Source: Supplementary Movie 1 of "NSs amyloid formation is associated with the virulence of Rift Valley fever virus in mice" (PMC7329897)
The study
The authors infect mammalian cell lines and mice with Rift Valley fever virus and use light and electron microscopy, biochemistry and mutant viruses to study how its small protein NSs, a major virulence factor, is organised inside cells.

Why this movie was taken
Most of the imaging is of fixed cells; this movie follows NSs in living cells. Vero cells (African green monkey kidney) were exposed for 3 h to a recombinant virus (about 5 infectious units per cell) whose NSs carries a small tetracysteine tag at its N-terminal end. The virus was then replaced by medium containing ReAsH (200 nM), a membrane-permeable dye that becomes fluorescent when bound to the tag, and recording began. Red: ReAsH, reporting tagged NSs; some background is possible. No marker for nuclei or cell outlines is described. Single panel, wide-field, one focal plane, 37 °C, one image every 5 min for about 23 h, played at 15 frames per second. No clock or scale bar is visible in the two frames checked; scale not given.

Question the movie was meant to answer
How do the amount, location and arrangement of NSs signal in living infected cells change over time, if at all?

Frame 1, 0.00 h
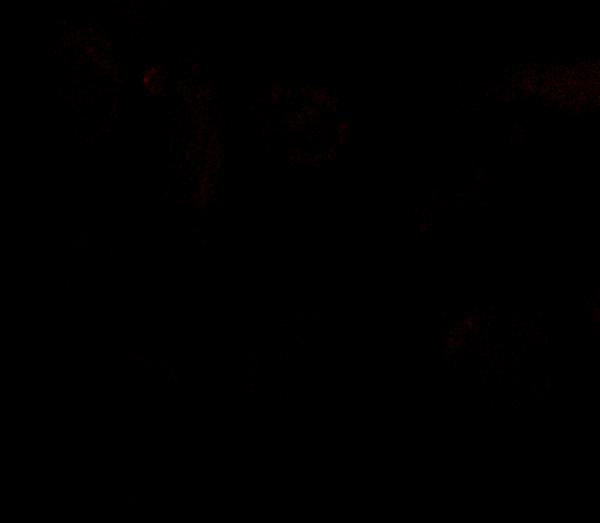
Rift Valley fever virus copies its RNA genome in the cytoplasm of these Vero cells and uses host ribosomes to make NSs, a small protein that disarms the host. In other work, NSs shuts down host transcription by attacking the general factor TFIIH, blocks interferon induction and drives degradation of the antiviral kinase PKR. It also enters the nucleus, although the virus does not replicate there, and builds filaments. Vero cells cannot make their own type I interferon, so infection should proceed with little of that resistance. ReAsH enters living cells and fluoresces on binding the tetracysteine tag, so its signal should follow NSs accumulation and arrangement, although labelling must keep pace with synthesis and the dye also sticks to other cysteine-rich proteins.

About 3 h after virus was added, the cells hold little detectable labelled NSs. Only strong brightening brings out a few faint, diffuse patches, some curved around darker centres, perhaps cytoplasm around nuclei, and no filament can be recognised. This could be the first NSs, since its mRNA is known to be made early, or just nonspecific dye and autofluorescence; with compression this coarse, the frame cannot separate them. A sustained, cell-specific rise would favour NSs.

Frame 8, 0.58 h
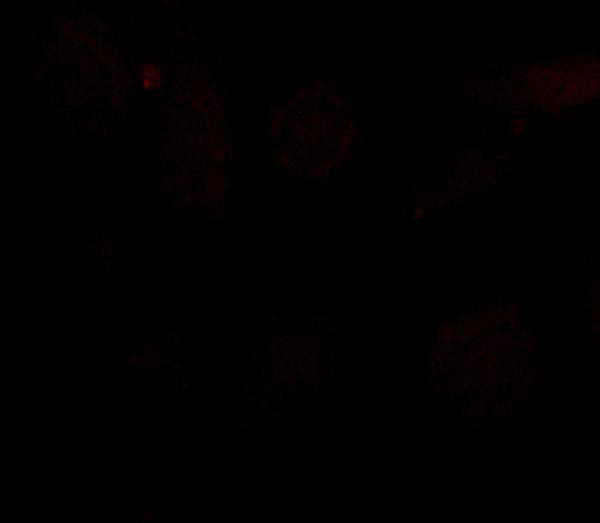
The Vero cells are probably loading with ReAsH rather than making a burst of NSs. Nearly every visible cell brightens together within about 10 to 20 min, then levels off and dims slightly by 0.58 h. Dye crossing the membranes and settling onto cysteine-rich host proteins would produce such a quick, shared rise and plateau. NSs synthesis should instead keep climbing, and at different rates in different cells, because each received its own dose of virus. Some early NSs may be hidden in this signal, but the rise is not the sustained, cell-specific one that would identify it. The later dimming is small and could reflect bleaching, dye redistribution or focus.

Signal now spreads across most cell bodies, so the dark centres seen at the start are weak evidence for unlabelled nuclei. One rounded cell keeps a rim around a diffuse central patch, which without a nuclear marker cannot be called nuclear NSs. No cell shows a filament.

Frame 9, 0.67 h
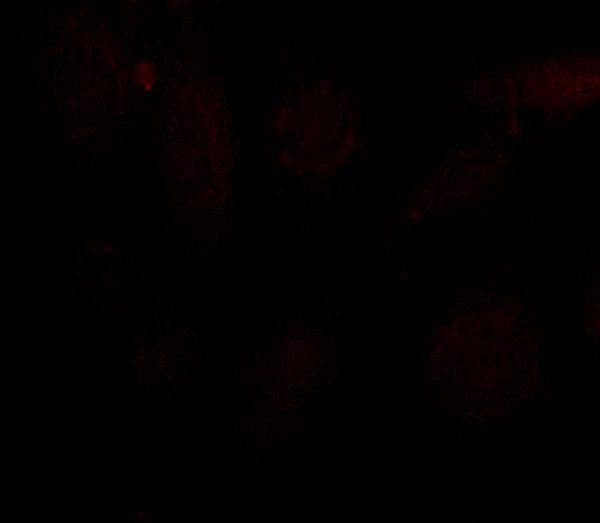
The Vero cells brighten again, all together, over these five minutes, so this is probably more dye signal rather than a step in NSs build-up. Their diffuse signal jumps by roughly 1.4 to 3 times in every cell body at once, most in the faintest ones, and passes its earlier peak. Such an abrupt, shared change fits focus, illumination or dye still equilibrating better than viral protein synthesis, which should pull some cells ahead of others. The slight dimming noted at 0.58 h therefore need not mean bleaching or dye redistribution.

In the rounded cell, the central patch has blended into a more even interior, while patches along the rim stand out a little more. That weakens any reading of the patch as NSs gathering in a nucleus. The rim could be dye held in the cytoplasm or its membranes, but out-of-focus light and compression limit what can be said. The faint streak in the neighbouring elongated cell is too weak and brief to call a filament. Any NSs made so far is probably still below this background.

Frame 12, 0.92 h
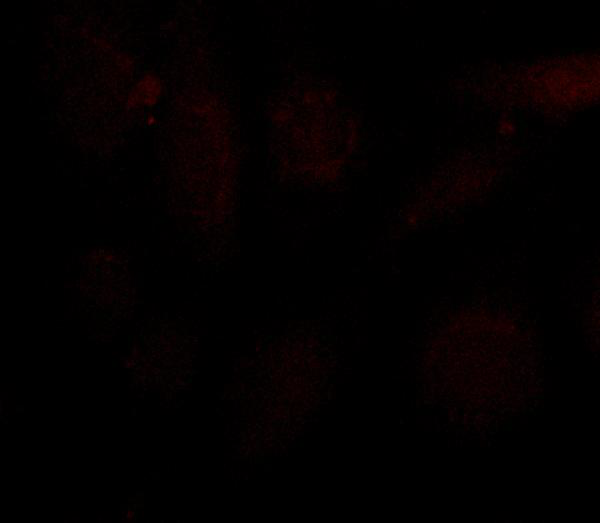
The Vero cells still show no NSs build-up that stands out from dye background. Their diffuse signal dips by 0.83 h and then rises in all cell bodies together, ending above where it began, by a fifth to a third in most cells and more in the faintest. Such a shared fluctuation fits focus, illumination or continued dye entry better than viral protein synthesis, and no filament appears.

The cells are active, though. In the rounded cell, the rim and diffuse centre become distinct again for one frame, then the rim breaks into patches. Its blending at 0.67 h was therefore weak evidence against a nuclear patch. Rearrangement within minutes suggests dye-holding cytoplasm or membranes shifting as the cell changes shape, rather than a stable NSs assembly.

Between two neighbouring cells, a small bright body broadens while the dot attached to it moves away and separates. This is probably a membrane bleb, vesicle or cell fragment that binds dye strongly. Its brightness alone does not identify NSs.

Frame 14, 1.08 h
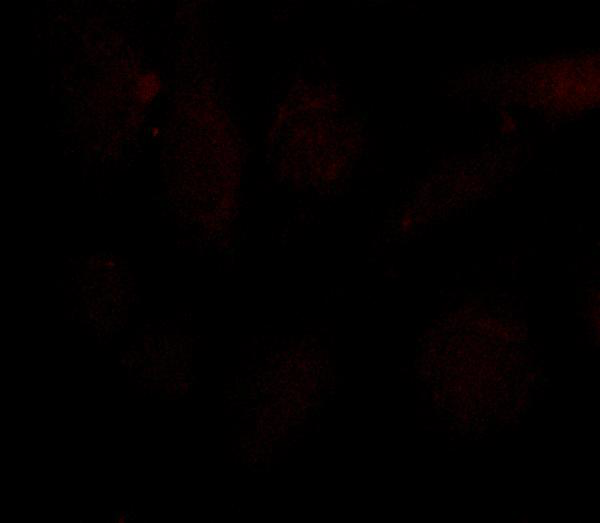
The Vero cells, about 4 h after virus was added, still show no NSs accumulation that rises above the dye background. Nearly every cell dims at 1.00 h and partly recovers by 1.08 h. No cell pulls ahead and no filament forms, so any tagged NSs already made remains too scarce or too dispersed to recognise.

The rounded cell again shows a clearer rim during the shared dip, then a one-sided arc over a diffuse interior as signal returns. That coincidence suggests focus or compression accounts for part of the rim's coming and going, so I put too much weight on cytoplasmic rearrangement at 0.92 h.

Between the two neighbouring cells, the detached dot drifts farther from the bright body, which loses its tapered end and rounds up against one cell. This supports a separate vesicle or fragment, and probably a bleb or retracting protrusion, rather than an NSs assembly.

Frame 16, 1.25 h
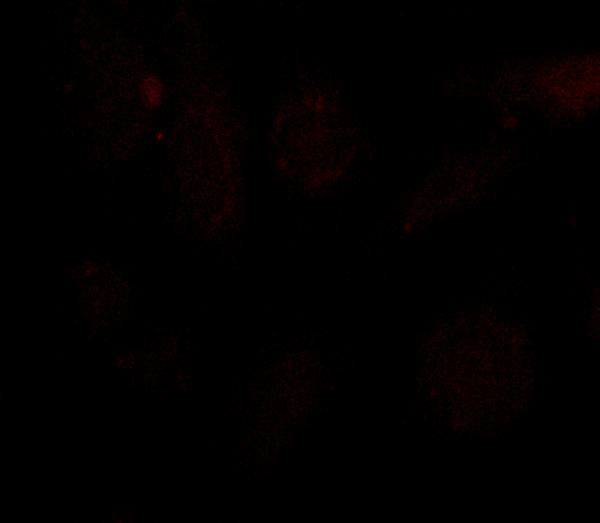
The Vero cells still make no NSs that can be told apart from dye background. Over these ten minutes their diffuse signal stays level or dims slightly, no cell pulls ahead and no filament appears. Two rounded cells had a brighter arc along one side at 1.08 h; in one it breaks into small patches around the edge, and in the other it fades into an even interior. NSs building a stable assembly should persist and grow, so these arcs were more likely uneven dye in cytoplasm or membranes, or focus and compression.

Between the two neighbouring cells, the bright body tapers toward the dot again and then becomes a smooth oval, while both shift in the same direction by about the same amount. Their gap has stopped widening, so I called the dot separate too firmly at 1.08 h. An unseen thin membrane strand may still link them, or one moving cell margin may carry both. Either fits a bleb or retracting protrusion, though a fragment remains possible.

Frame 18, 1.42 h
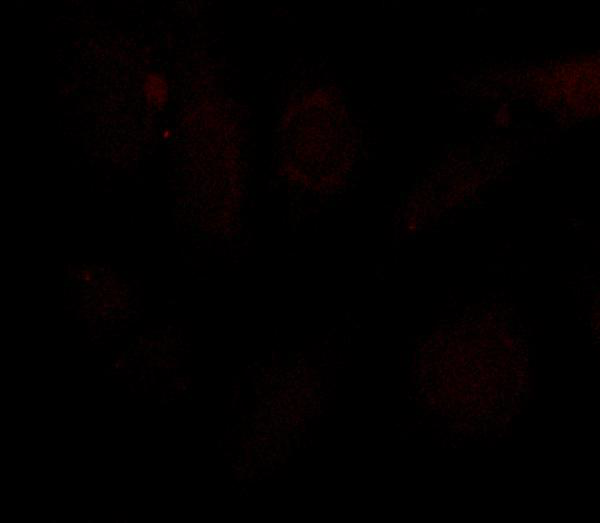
The Vero cells still show no NSs accumulation above the dye background. Their diffuse signal falls at 1.33 h and returns by 1.42 h in nearly all cells together, which points to focus or illumination rather than viral protein synthesis, and no filament appears.

In the rounded cell, a nearly complete rim reappears around a diffuse centre, with a darker band between them. This time it sharpens as signal recovers, and small dots in other cells look crisper too, so the rim is not simply a product of dim frames, as 1.08 h might imply. It probably reflects real cell anatomy coming in and out of focus, perhaps dye-rich cytoplasm around a nucleus. The centre has not brightened steadily, so it is not evidence of NSs entering the nucleus.

Between the two neighbouring cells, the bright body and its dot again shift the same way with little change in their gap, and the body faintly tapers toward the dot. That favours a shared membrane attachment or moving cell margin over a free fragment.

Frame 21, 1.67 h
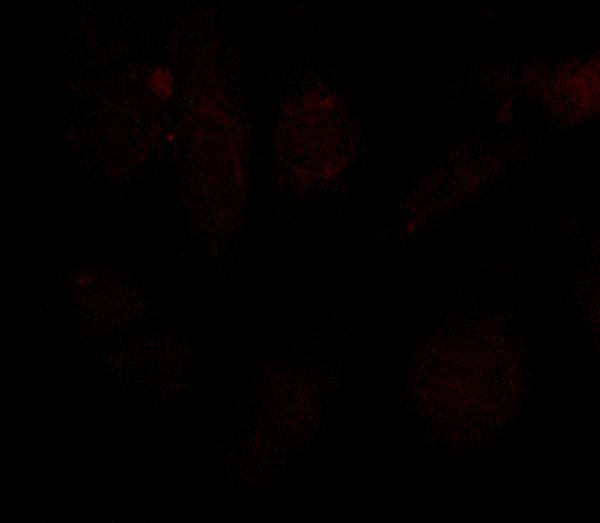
The Vero cells still hold no NSs that can be told apart from dye background. Their diffuse signal dips at 1.58 h and recovers by 1.67 h without a sustained rise; no cell pulls ahead and no filament appears. In the rounded cell, the rim seen at 1.42 h breaks into patches, reappears as a thinner edge with a cap at one end, then breaks up again around a more even interior. An NSs assembly should hold together and grow, so dye-rich cytoplasm or membranes shifting, or moving through focus, remains the better reading.

Between the two neighbouring cells, the bright body keeps its taper until 1.50 h, then rounds up and pulls away from its dot, mostly by 1.58 h. This weakens the fixed attachment I favoured at 1.42 h. A stretching or broken membrane strand, as in a retracting protrusion, would fit better. The adjacent elongated cell faintly extends at the end away from the bright body, probably by ordinary spreading or migration.

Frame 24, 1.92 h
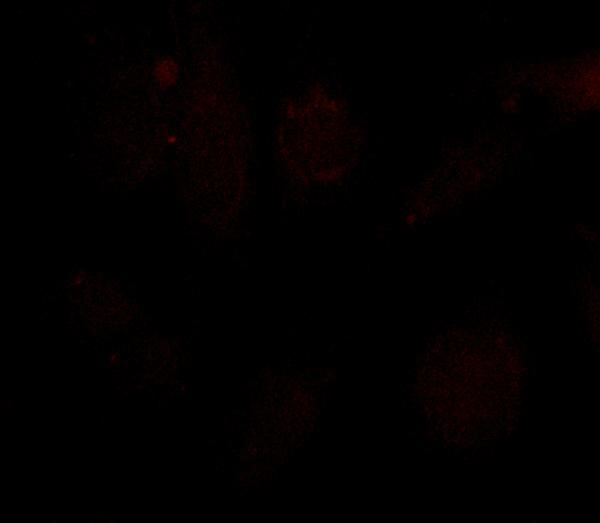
The Vero cells, nearly 5 h after virus was added, still show no NSs build-up above the dye background. Their diffuse signal dips at 1.75 h, recovers at 1.83 h and dips again, no cell pulls ahead and no filament appears.

In the rounded cell, a patchy cap and an arc at the opposite end now persist for three frames around a dimmer interior. This steadier arrangement supports dye-rich cytoplasm surrounding a nucleus, though no marker confirms one. Small dots stay at the tip of the elongated cell farther along and at the edge of another cell. They may be endosomes or lysosomes that trap dye; nothing yet ties them to NSs.

Between the two neighbouring cells, the bright body keeps moving away from its nearly stationary dot, again favouring a stretching or broken strand. The adjacent cell's far end looks shorter by 1.92 h, so the extension I noted at 1.67 h was not sustained, though dimming may hide a thin edge.

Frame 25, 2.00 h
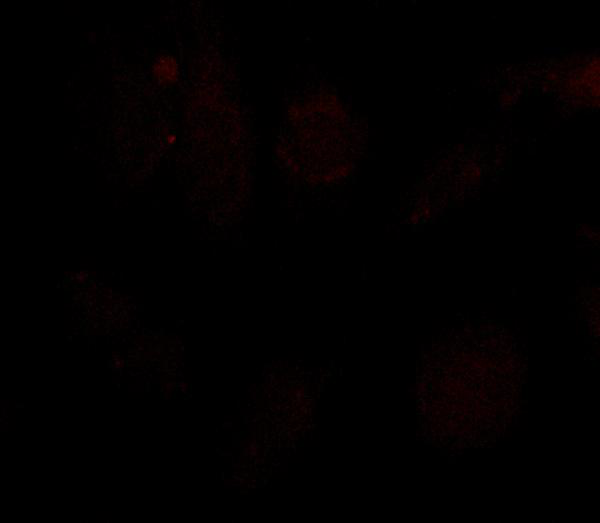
The Vero cells, now about 5 h after virus was added, still show no NSs accumulation that stands out from the dye background. Their diffuse signal is level or slightly lower, no cell pulls ahead, and no filament appears.

In the rounded cell, the cap and opposite arc persist, and small patches along one flank now link them into a more complete rim. A slightly darker band separates this rim from the diffuse centre. This adds to the case for granular, dye-rich cytoplasm around a nucleus, probably including membranes or endosomes, although NSs made in that cytoplasm cannot be excluded. The centre does not brighten, so nothing indicates nuclear import. At the elongated cell's tip, the dot dims and a second appears beside it, as trapped dye in moving vesicles might look.

Between the two neighbouring cells, the bright body moves a little farther from its stationary dot, widening the gap by about 5%, so the separation continues slowly. A thin strand between them remains possible.

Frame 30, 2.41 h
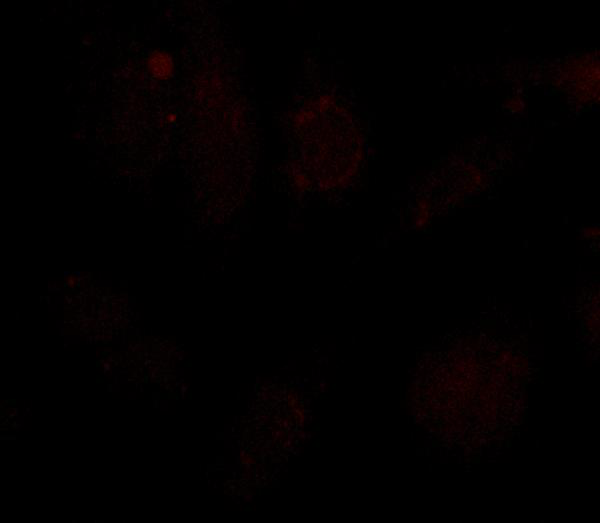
NSs may be starting to gather in one Vero cell, nearly 5.5 h after virus was added, although the shared diffuse signal still looks like dye. In the lower elongated cell, patches along one side persist from 2.25 h, and their contrast over the cell body rises by about two thirds from its 2.00 h level. The large cell stays smooth. A change confined to particular cells is what NSs synthesis should give and dye loading should not, but dye-rich vesicles remain possible. The diffuse signal itself peaks in all cells together at 2.17 h, falls and partly recovers, and no clear filament appears.

In the other elongated cell, tip dots merge into a short streak. In the rounded cell, the rim blurs at 2.17 h, then returns as a cap and a thin arc along the flank opposite the one filled by patches at 2.00 h, while the centre stays diffuse.

Between the two neighbouring cells, the dot moves toward the nearly stationary bright body, fastest after 2.25 h. The earlier separation was therefore reversible, which weakens the broken-strand idea; an elastic tether, a moving cell edge or vesicle transport now fits better.

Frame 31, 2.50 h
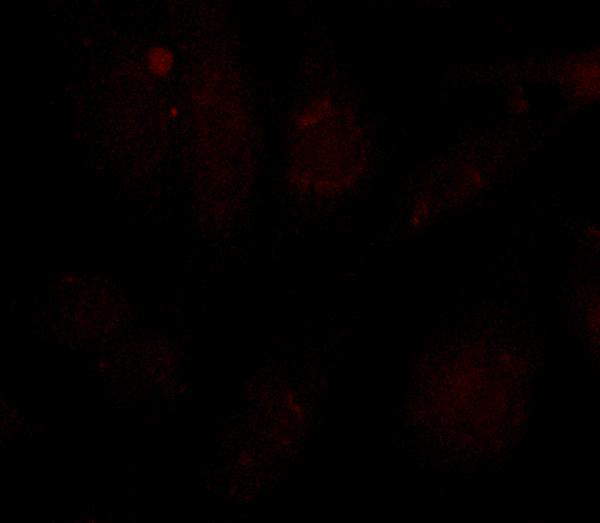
NSs remains hard to separate from dye in most Vero cells, about 5.5 h after virus was added, but the lower elongated cell keeps its localised signal. Its side patches now form a short, crooked streak at the same place on the flank, brighter than at 2.41 h. Staying put while gaining contrast fits an early NSs assembly as well as clustered vesicles; growth or dispersal would decide. Diffuse signal rises by about a third to two thirds in all cells together within five minutes, which points to focus or illumination rather than synthesis.

The other elongated cell's tip streak persists, and a second focus stands at the far end of its cell body. The rounded cell keeps its granular material at two opposite ends: the cap's separate patches merge into a broader slanting band, the opposite arc becomes more continuous, and the thin flank arc fades. Because the centre stays diffuse, this probably reflects dye-rich vesicles or membranes crowding around a nucleus, although early cytoplasmic NSs could contribute.

Between the two neighbouring cells, the bright body and its dot shift the same way, with their gap narrowing only slightly. The approach has slowed, which fits a shared moving cell edge or a tether.

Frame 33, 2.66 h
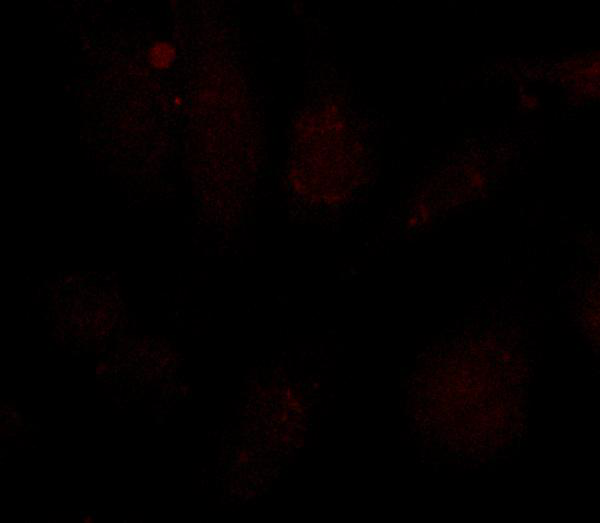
NSs may be building a first assembly in the lower elongated Vero cell, about 5 h 40 min after virus was added. Its crooked streak looks more broken at 2.58 h, then gathers again by 2.66 h on the same stretch of flank. The loss of outline coincides with a shared dip in signal, so focus or compression explains it at least as well as vesicles dispersing. The cell's focal contrast stays well above its level before 2.25 h, whereas the large cell remains smooth. Vesicle clusters cannot be excluded, because no straight fibre has formed.

The other elongated cell's tip streak resolves into a dot beside a small curved patch, and the focus at its far end remains. In the rounded cell, the slanting band splits into two patches and spreads into a ragged row, while the opposite arc thins and a patch stands out at one end, probably dye-rich membranes shifting around a nucleus.

Between the two neighbouring cells, the dot first closes in on the bright body, then both move the same way with their gap nearly constant, which again favours a tether or shared cell edge.

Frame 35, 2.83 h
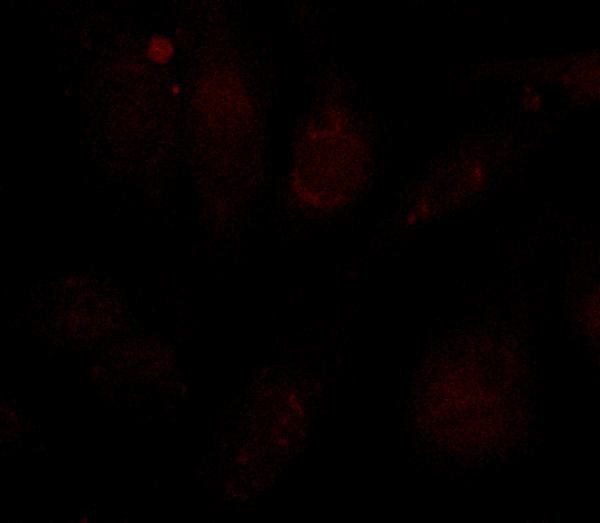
NSs is probably gathering in the lower elongated Vero cell, nearly 6 h after virus was added. The flank patches hold their place through the shared dip at 2.75 h and return as a short line with smaller patches by 2.83 h, the clearest so far. The other elongated cell also keeps foci at both ends of its body. Most other cells show only diffuse signal that falls and recovers together, and no long filament appears.

The rounded cell now gives its clearest sign of a nucleus ringed by dye-rich cytoplasm. Its ragged row becomes an arch at 2.75 h, then part of a nearly complete ring around an even, dimmer interior, with patches beyond the ring where the cell tapers. Those patches could be Golgi, endoplasmic reticulum or vesicles. Focus may have sharpened the ring, and early cytoplasmic NSs could add to it, but nothing is concentrating inside.

The tall cell beside the bright body brightens diffusely in its upper half. One frame cannot separate a focus change from new NSs, so persistence would matter. The dot approaches the bright body until 2.75 h, then both move together, again fitting a tether or shared cell edge.

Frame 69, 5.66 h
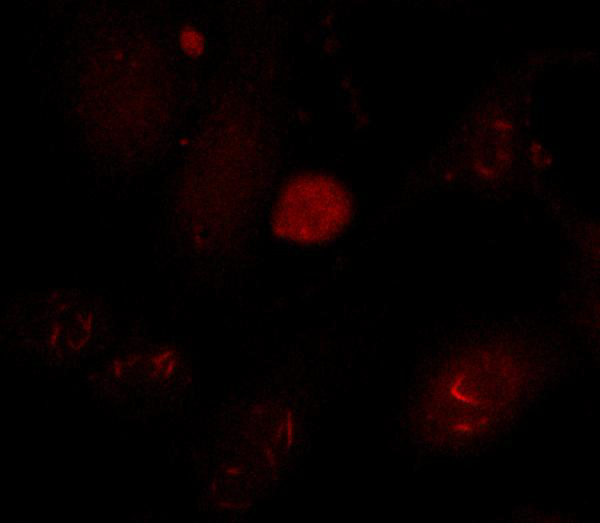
NSs is now probably assembling into filaments in several Vero cells, about 6 to 9 h after virus was added. In the lower elongated cell, the flank patches sharpen into a lasting straight streak by 3.75 h. The paired cells gain short streaks from about 3.75 to 4.25 h, and the other elongated cell gains arcs around an oval zone by about 4.4 h. The large cell first brightens diffusely, then forms foci at 3.8 to 4.1 h; one becomes a hooked filament by about 4.8 h and another a shorter one. This persistent, cell-by-cell growth fits NSs joining existing assemblies as its concentration rises, perhaps with bundling.

Some filaments curve around darker interiors, but without a nuclear marker they could lie inside a nucleus or in the cytoplasm around it.

The rounded cell's ring gives way to two bright caps at opposite ends, then to an even glow as the cell contracts, mostly by 4.25 h. It leaves a thin beaded trail, probably a retraction fibre, and becomes nearly spherical without a filament. Rounding alone thickens the cell and concentrates label; mitosis, injury or soluble NSs could contribute. The two tall cells stay diffuse, so NSs build-up there may be later or absent.

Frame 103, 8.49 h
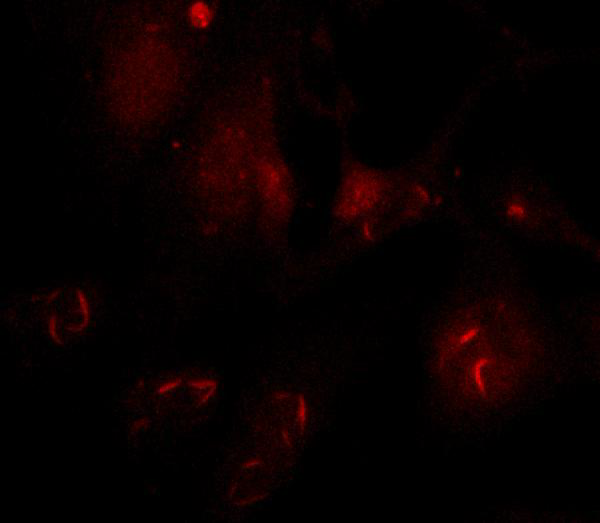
The NSs assemblies are maturing while the rounded cell, about 9.3 to 9.5 h after virus was added, completes division. It is a sphere at 6.25 h, pinches at 6.41 h and is two daughters by 6.5 h. A thin bridge joins them until about 7.5 h and leaves a small dot in the gap, as a midbody remnant would. This settles the 5.66 h question in favour of mitosis, with rounding causing much of the brightness. Neither spreading daughter has a clear filament; the nearby streaks belong to a migrating neighbour. NSs can arrest the cell cycle in other work (PMC4930582), so this cell probably held little NSs, though soluble protein remains possible.

In the paired cells, fine streaks give way to fewer, longer, thicker arcs, mostly by about 7 h, as growth plus lateral bundling or joining would produce. The large cell's two filaments turn the same way between about 6.3 and 7.5 h, the shorter one by about half a turn, then swing partly back by 8.2 h. They are probably carried in one turning compartment. The tall cells brighten slowly, and the central one shows its first faint puncta from about 8.3 h, so its haze probably includes NSs. A cell arriving at the right brings a bright crescent-shaped focus.

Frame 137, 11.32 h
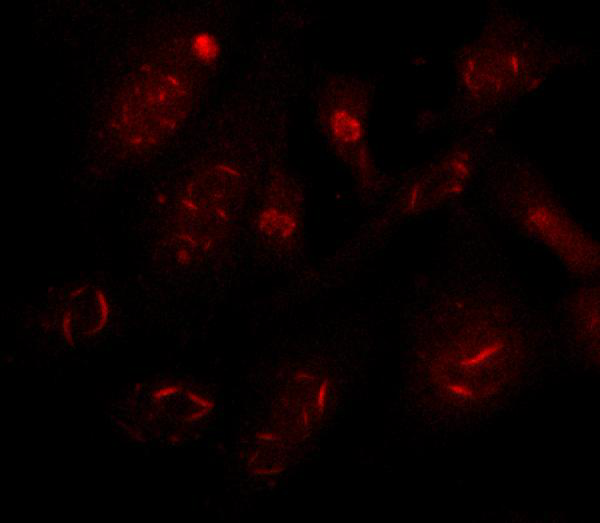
NSs filament assembly, about 11.5 to 14.3 h after virus was added, now reaches the cells that were diffuse. The central tall cell's puncta multiply, and by about 9.8 to 10.4 h several have lengthened into streaks. Its haze falls by roughly a third between 9.3 and 10.8 h, as soluble NSs joining fibres would produce. The upper tall cell starts later: puncta appear from about 9.3 h within an oval zone and some elongate, but its haze does not fall, so synthesis may keep pace there. Another cell crawls in from above at about 9.3 h already carrying short fibres around an oval zone. Filaments in the older cells persist with little growth.

The two cells facing each other across the gap can be followed back to the division. Both daughters draw diffuse signal into compact, lobed clusters from about 9.3 to 10 h. These could be small NSs-filled nuclei or aggregates beside them. Lobed nuclei are reported in infected cells when NSs is present (PMC4930582).

In the large cell, both filaments turn the same way around each other by about a third of a turn after 9.7 h, opposite to the sense seen near 7 h. With the oval zones, that favours nuclei, though no marker confirms it.

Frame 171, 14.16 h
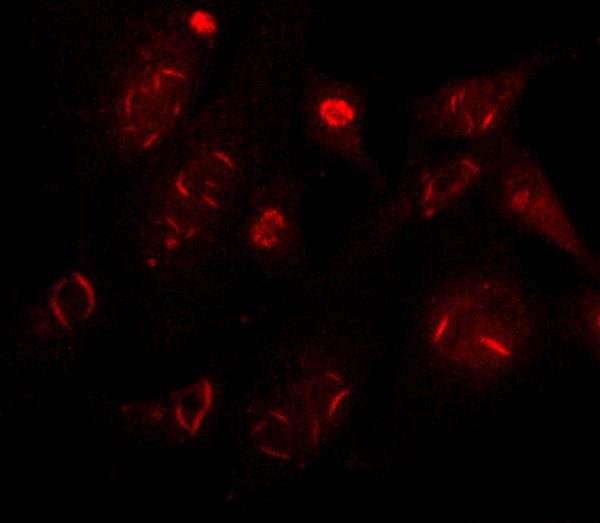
NSs fibres are now consolidating in cells that started late, about 14.3 to 17.2 h after virus was added. In the upper tall cell, scattered puncta give way to fewer, longer streaks, mostly by 13.2 h, consistent with soluble NSs joining existing fibres and short pieces merging. In the older cells, filaments lengthen little. One of the paired cells draws its arcs into a narrow, nearly closed loop after 12.7 h, probably because the compartment holding them is reshaping.

The large cell's filaments turn together by more than a third of a turn one way until about 13.75 h, then by about a fifth of a turn back by 14.16 h, while their mutual angle opens. The compartment probably rocks, as cultured-cell nuclei can when motors pull on them, but its filaments are not rigidly fixed.

The daughter beside the gap gains about half again in cluster signal around darker spots, without long fibres, and its sister gains less. NSs is probably still accumulating there, perhaps in a small nucleus excluding it from nucleoli. The right-hand diffuse cell keeps the single compact patch it already had, so NSs there may stay in one small body instead of spreading into fibres.

